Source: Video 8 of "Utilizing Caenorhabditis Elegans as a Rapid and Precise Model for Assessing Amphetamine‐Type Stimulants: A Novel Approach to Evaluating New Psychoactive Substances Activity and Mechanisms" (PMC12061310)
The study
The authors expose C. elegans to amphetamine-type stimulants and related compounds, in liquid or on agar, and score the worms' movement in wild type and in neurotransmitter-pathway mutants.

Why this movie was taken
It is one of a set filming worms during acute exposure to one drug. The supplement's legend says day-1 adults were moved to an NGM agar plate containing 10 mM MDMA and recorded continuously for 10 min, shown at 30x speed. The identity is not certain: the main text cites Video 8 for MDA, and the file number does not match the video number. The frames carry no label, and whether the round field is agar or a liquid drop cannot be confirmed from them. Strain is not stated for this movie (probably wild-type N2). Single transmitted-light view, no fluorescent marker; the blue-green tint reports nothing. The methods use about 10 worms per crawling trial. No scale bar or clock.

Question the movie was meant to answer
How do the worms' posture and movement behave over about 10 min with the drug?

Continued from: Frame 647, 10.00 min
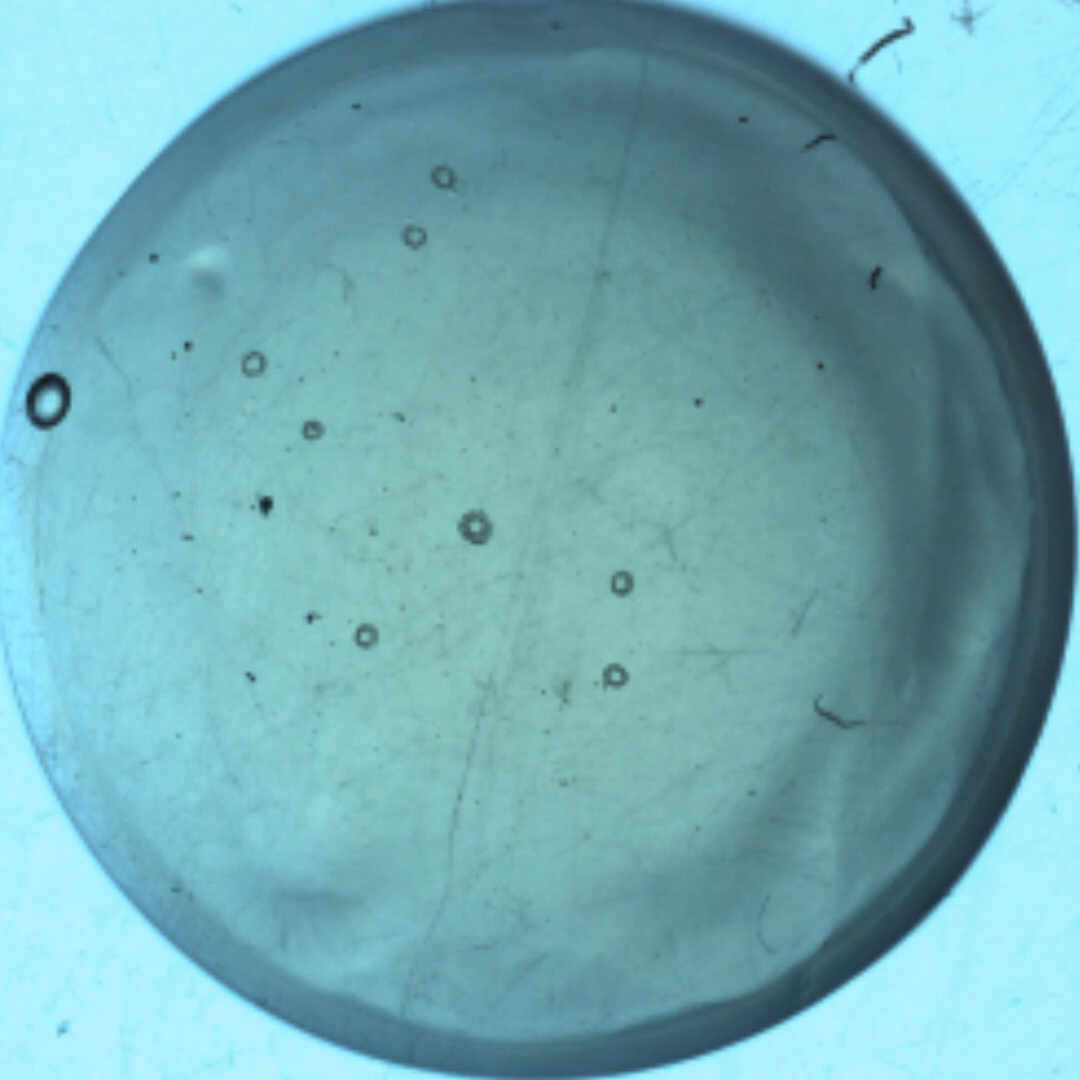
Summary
*C. elegans* moves when cholinergic motor neurons contract body-wall muscle on one side, GABAergic neurons relax the other, and the bend travels along the body. Here that balance tips to one side. Ten adults arrive one by one between about 0.06 and 4.33 min. Several ride in coiled, open within seconds, then stall in a hook or ring: the first closes by 0.62 min, the third by about 1.6 and the seventh by 3.20. One-sided muscle tone is the likely cause.

Worms that stay mobile show the same imbalance as circling. The second makes about 16 turns between 1.47 and 6.16 min, each near 18 seconds and about half a body length wide, until it touches the first worm's ring and wraps around it. The ninth makes seven to eight wider loops in bursts separated by rests. The state is not fixed: the fifth and fourth uncurl near 3.5-3.8 min and relapse after about 4.1. Six rings are present by 5.60 min. At 10.00 min, eight rings hold nine worms and only the ninth is free. From other work, raised dopamine slows crawling [PMC6513266], so altered monoamine signalling is plausible.

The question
The movie answers this partly. It clearly shows posture shifting toward sustained coiling: at 1.27 min three worms form a ring, a hook and an arc; at 4.33 min five of ten are ringed; at 10.00 min nine are. Movement is not simply weak. The second worm covers some five body lengths of path per minute, but a steady turn in one direction brings it back to the same place, so the group is biased and coiled rather than uniformly paralysed.

The movie alone does not show that the drug causes this. It has no vehicle control or pre-exposure view, drug identity is uncertain, and staggered arrival leaves the last worm under six minutes' exposure. The paper's other agar movies help: in similar round fields with similar picking, those labelled AMPH and MDA end with most worms uncoiled, while the METH one ends with about eight of ten ringed. Picking and this kind of field therefore do not coil every worm, though batches and drug labels could also differ. The rimmed round field matches those agar movies rather than the irregular drops of the solution movies.

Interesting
1. Coiling starts very fast. The seventh worm closes within about six seconds, whereas tyramine on agar took 77 seconds to stop half the heads and 149 seconds the bodies in other work [PMC3614513]. A sensory reaction or liquid film could start the curl, with drug maintaining it. I am confident of the timing but not the cause. Vehicle controls, wet and dry agar, and chemosensory mutants such as *tax-4* would help.

2. Circling and coiling may be degrees of one imbalance. The second and ninth worms circle, and the eighth turns slowly before coiling, all in the same direction as viewed and with the same side inward. Killing only the GABAergic VD or DD neurons makes worms circle ventrally or dorsally [PMC3614513], so unequal inhibition of the two sides is a plausible guess. Circling is certain; the shared direction could be chance in three animals. A vulval marker would give the side, and calcium imaging of DD, VD and muscle would test the cause.

3. Coils can open and return without the pick in view, as in the fourth worm, while contact can lock a moving worm, as in the second. Reversal is certain and mechanism a guess; confidence in capillary capture is low. Drug washout, *dat-1*, *mod-5*, *cat-2* and *tph-1* mutants, and single-worm trials could separate drug from restraint.

